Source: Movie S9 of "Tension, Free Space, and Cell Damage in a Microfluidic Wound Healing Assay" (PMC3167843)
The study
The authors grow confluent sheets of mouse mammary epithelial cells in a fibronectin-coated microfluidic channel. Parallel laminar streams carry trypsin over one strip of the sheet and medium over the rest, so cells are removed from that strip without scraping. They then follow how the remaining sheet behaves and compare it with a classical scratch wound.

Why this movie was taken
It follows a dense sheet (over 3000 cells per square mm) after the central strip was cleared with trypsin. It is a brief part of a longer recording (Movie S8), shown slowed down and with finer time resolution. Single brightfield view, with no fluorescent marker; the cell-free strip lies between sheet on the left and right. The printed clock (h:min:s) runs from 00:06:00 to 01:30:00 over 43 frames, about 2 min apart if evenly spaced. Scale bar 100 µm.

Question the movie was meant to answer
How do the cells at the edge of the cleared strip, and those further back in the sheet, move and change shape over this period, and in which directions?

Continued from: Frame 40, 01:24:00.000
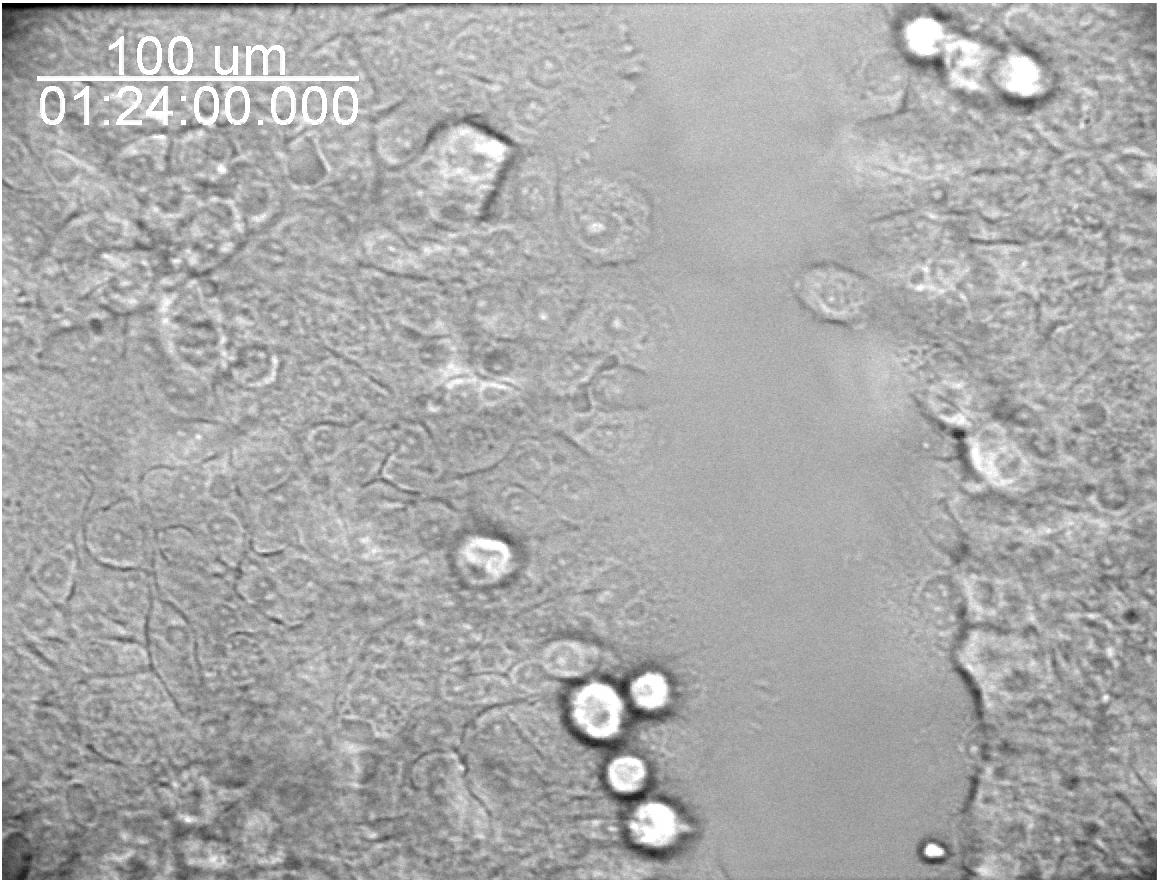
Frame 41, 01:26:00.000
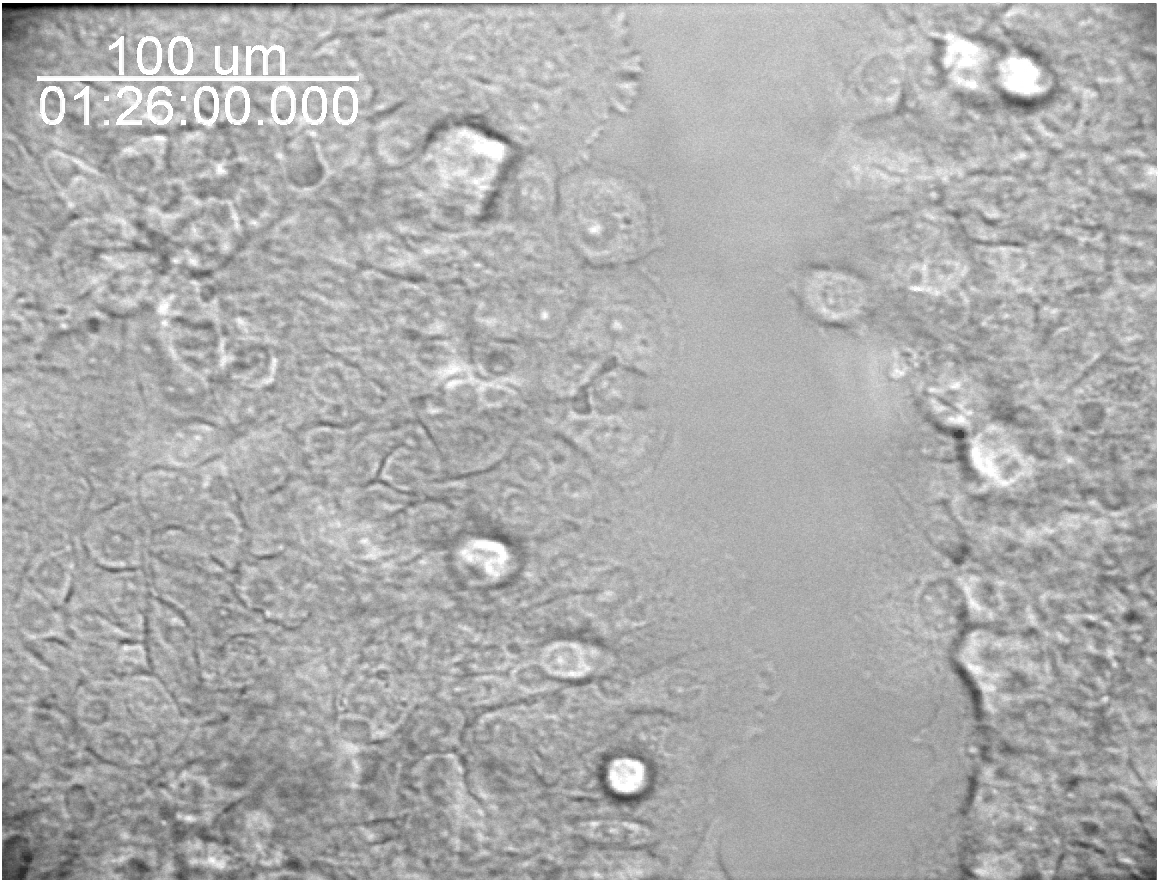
Several poorly attached cells are suddenly lost from the margins while the spread epithelium holds. Within 2 min, three of the four rounded cells on the lower-left edge vanish, along with one at the upper right and a small bright body at the lower right. Such abrupt loss on both sides fits detachment by a brief flow or medium change better than crawling, spreading or separate deaths, though the disturbance itself is not seen.

No hole is left behind: flat, nucleated cells and continuous lamellae occupy those sites, strongly supporting the view that the rounded cells lay on top of the sheet and did not lead it. The lone cell stays in place, so its integrin grip is probably firmer than I suggested at 50 min.

Lamellar margins stand out more sharply on both sides, including one about 15 µm ahead of the lower-right thick border. Changed focus probably contributes, because ruffles already lay near these positions. Neither sheet recoils or surges forward; deeper cells only reshape locally.

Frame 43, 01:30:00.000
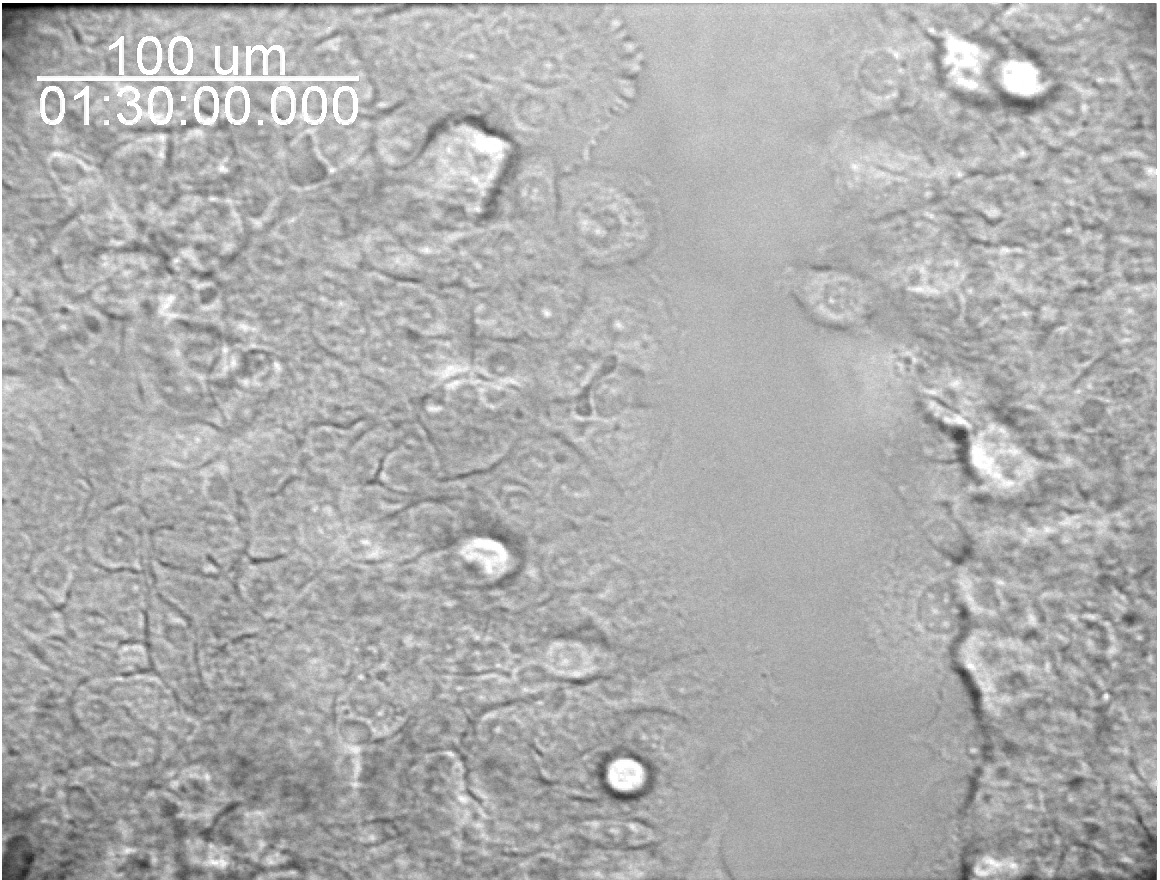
The lone cell is regaining its grip: its oval body thins and draws out into two points, the sharper one reaching a few micrometres into the strip while its nucleus barely moves. This fits new protrusion anchored by integrins and supports firm attachment after the disturbance.

Thick cells behind the left edge keep losing their bright rims. The pointed cell that spread earlier dims further, and a bright pair higher up resolves into a broad, flatter cell with an arched border. On the right, a bright edge cell turns from rounded to angular, so some thick cells there are probably still spreading too. The ruffled upper-left front and both lower margins hold; a ruffle at the lower right brightens and fades without clear net gain.

Deeper cells gain clearer nuclei and redraw their borders, and the left sheet no longer slides backward. Overall, edge cells have protruded into the strip while left followers flattened, rearranged and first moved away from it, then stopped. That favours edge spreading over leaders pulling the sheet. Relief of crowding or contraction deeper in the sheet could each explain the backward movement.

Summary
The epithelium gains free space mainly by spreading its edge cells, while the left sheet behind them moves the other way. Integrin grip and actin-driven protrusion (probably Rac–Arp2/3) can explain the spreading, though neither is labelled here. From 6 to 26 min, edge cells extend thin margins and the lone cell re-attaches. Over 84 min, the left front gains from about 6 µm at the upper-left edge cell to about 35 µm in the thin lower-left lamella, which advances steadily at about 25 µm per hour before slowing. The lower-right border gains about 10 µm, its concave arc partly straightening, and then stops. Many thick cells flatten, at least one temporarily reverses, and junctions are redrawn throughout.

Left followers slide away from the strip together from the first minutes, at about 8–9 µm per hour deep in the sheet. They slow after about 62 min and have stopped by 90 min, having moved typically 7–12 µm. Deep right cells stay fixed and edge nuclei hold or advance, so drift cannot explain this. Between 84 and 86 min, several rounded cells vanish, leaving intact flat cells in place.

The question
Largely answered for direction, not for mechanism. Edge cells flatten and protrude into the strip from both sides, unevenly, with lamellae usually outrunning nuclei (6, 26, 62 and 90 min). Left followers change from straight-sided to curved or polygonal outlines and move backward, most strongly far from the edge and hardly at all next to it. The tissue between is stretched by roughly 10%. Leaders towing the sheet would give the opposite direction. A simple recoil from the free edge should move the edge most, so spreading near the edge that pushes followers back, or contraction deeper in the sheet, fits better. The right margin moves into the strip, with little net movement behind it. The longer recording of this field (Movie S8) shows the same early backward slide and its end, but no force or molecular markers.

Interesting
1. Left followers move backward while edge cells advance, and the right sheet does not mirror this. In a companion movie (S2), a dense sheet retracts within about 2.5 min of trypsin exposure, so some fast recoil may precede this movie; the slower slide here could be its tail or a separate relief of crowding. Sure of the movement, unsure of the cause. Test: nuclear tracking with traction microscopy, with and without blebbistatin, at several densities.

2. Rounded marginal cells detach abruptly, exposing flat cells and lamellae, and two of them had coalesced into one smooth body between about 50 and 84 min. They are probably weakly held, trypsin-damaged or dying cells lying on the sheet, so they could be mistaken for the front. Fairly sure of their position, unsure of their health or of true fusion. Test: confocal side views with a membrane marker, viability dye, and controlled flow pulses.

3. The top-left front carries faint radial ridges by 14 min that grow into regular teeth a few micrometres apart, clear at 62 min and strongest at 84–90 min, while it advances about 24 µm. They could be small ruffles or retraction between adhesion sites; focus may sharpen them. Low confidence in the cause. Test: fast imaging of LifeAct and paxillin with Arp2/3 or myosin inhibition.

